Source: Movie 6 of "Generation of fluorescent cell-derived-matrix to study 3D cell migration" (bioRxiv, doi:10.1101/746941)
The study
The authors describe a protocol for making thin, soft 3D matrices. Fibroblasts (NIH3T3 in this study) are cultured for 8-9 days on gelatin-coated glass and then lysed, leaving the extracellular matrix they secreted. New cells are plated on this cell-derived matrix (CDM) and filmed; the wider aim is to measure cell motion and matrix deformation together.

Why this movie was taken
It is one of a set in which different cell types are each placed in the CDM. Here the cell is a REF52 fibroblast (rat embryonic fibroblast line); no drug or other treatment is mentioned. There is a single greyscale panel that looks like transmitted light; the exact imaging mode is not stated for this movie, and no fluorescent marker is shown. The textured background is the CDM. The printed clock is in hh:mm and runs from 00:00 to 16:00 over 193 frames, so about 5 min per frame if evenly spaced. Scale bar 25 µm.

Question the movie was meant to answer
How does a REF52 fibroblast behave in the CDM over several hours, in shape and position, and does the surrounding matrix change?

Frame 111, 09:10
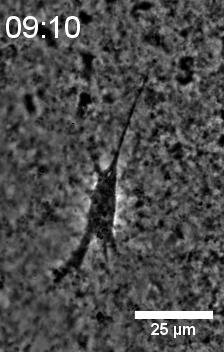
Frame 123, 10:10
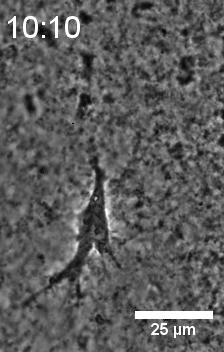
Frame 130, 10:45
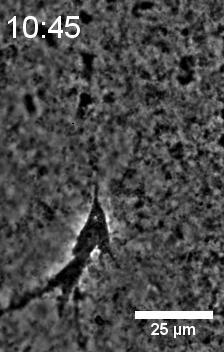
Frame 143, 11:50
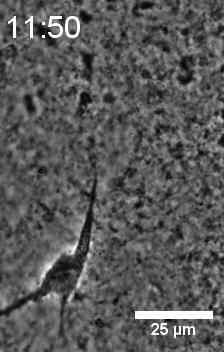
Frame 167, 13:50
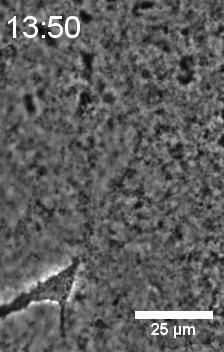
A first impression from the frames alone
One matrix shows two recovery speeds: snap recoil behind the tails, hours-long creep at the abandoned front. The notes measure the lower clump held about 3 µm inward until about 08:10, then returning in small steps until about 13:50. The outer prong on that side is already absorbed by 11:20. Fibrils behind the tails regain most of their displacement within about 10 minutes. Known: fibrous matrices can be viscoelastic, and adhesions can unload gradually. Inference: the clump region either creeps back viscously after hours of load, or stays weakly held by an unseen process or by the lower side strand. The summary's 'largely elastic' verdict does not separate these. Hold time differs strongly (hours against tens of minutes), so recovery may depend on load duration.

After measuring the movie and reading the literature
Matrix recoils in steps as the cell leaves
As this one fibroblast walked away, matrix beside the places it let go sprang back within minutes while other matrix, both in front and behind, took hours, but the cell was still close and probably pulling, so the slow part cannot be read as a property of the matrix.

What would settle the question, abrupt detachment after short and long holds, cannot be done on this movie. It shows one cell, no measured force, and a cell that leaves only at the very end. Cause is therefore inferred.

As this fibroblast leaves, it releases matrix it had pulled inward. The first reader saw a slow front and a snapping rear. The front clump is real: it and two neighbouring patches (3 of 3) were drawn in 3.1-3.5 µm, built up over about five hours, and came home over several more.

Its return has two fast steps, at frames 113-118 and 130-137, about 1.5 µm/h against 0.4 between. Both overlap cell events: the upper tail detaching, and a lower prong disappearing as the rear rounds. A third rear detachment, at frames 147-150, gave no step, so the match is 2 of 3. Four fifths of the displacement is back by 11:25.

Two speeds do exist. Matrix beside the released sites recoiled within about ten minutes (2 of 2 patches still loaded then; one poorly tracked), with a late time constant of 10 min against 42 min for the clump. But the division is not front against rear. Four upper rear patches lost most of their displacement before tail release and then decayed slowly, 54 min over the same period as the clump. Nor is it hold time: rear matrix, including the fast patches, had also been loaded for hours.

The cell had also not left the front. Strands stayed about 6 and 12 µm from the clump, one until about 14:15, which meets the first reader's own refutation test. The clump's extra displacement, about 0.3 µm, rises and falls roughly with the second strand; timing is imperfect, the contrast measure is not specific, and it happened once.

A mainly elastic matrix under changing grip fits best, about 70%. Against it stand the missing third step, weak correlation between clump and upper rear (0.25), and smooth late decay. A slow viscoelastic part remains possible.

The source paper calls these matrices elastic and unmodified by cell passage; Fig. 4e, the only figure of this cell, shows snapshots, and no recovery curve was found. The nearest paper opened, from the same group and including REF52 cells, attributes extension to elastic relaxation after detachment and saw no tweezer hysteresis. What is left as new is one cell's unloading curve.

Of four other movies opened, none gave a usable recovery curve. Fig. 4e's scale differs about twofold from the movie's; timing and ratios are unaffected.

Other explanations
(a) Elastic recoil plus a slow viscoelastic part, about 20%. For: slow decay in front and upper rear, no visible step at the third detachment. Against: cell force never removed until the end; the group's tweezer test saw no hysteresis, but at amplitudes and times that do not test hours-long loads.
(b) Recovery set by load duration, about 3%. Against: rear was also loaded for hours, and 2 of 2 long-held patches by the release sites recoiled fast.
(c) Tracking, focus or drift error causing the small late tail, about 7%. Focus varies, common shifts reach about 0.2 µm; the 3 µm signal is visible by eye and in 3 of 3 patches.
(d) Permanent remodelling: untestable, no load-free starting frame.

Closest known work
Nearest, PMC9395190 (passages opened; same group and assay, includes REF52): attributes extension to elastic relaxation of the matrix after local detachment, and reports no tweezer hysteresis. Same: relaxation tied to detachment. Differs: minute-scale oscillation; no hours-long unloading curve in the passages read.
PMC6414652 (passages opened): adhesion failure at the trailing edge gives sudden recoil of synthetic fibres.
PMC6472805 (passages opened): partly irreversible collagen and fibrin remodelling, measured after lysis, which removes all cell force.
PMC5635002, PMC12055646 (search summaries only): collagen plasticity; cell-derived fibronectin fibrils called viscoelastic.
Left as new: only the hours-long unloading curve of one cell; no new mechanism.

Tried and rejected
Fixed-template tracking lost lock near the cell; backward tracking with an updated template replaced it. Exponential fit to the clump after frame 138 is unconstrained (tau at its 400 min bound). Movie 2 recovery timing rejected, moving drift reference. Patches t2a and t2b not used: t2a and t2b have no track before about frame 115. Contrast of the nearer strand was inconclusive; that strand rests on viewing. My first-draft statement that rear and front recover alike was narrowed: it holds for the four upper rear patches, not for t2c and t2e.

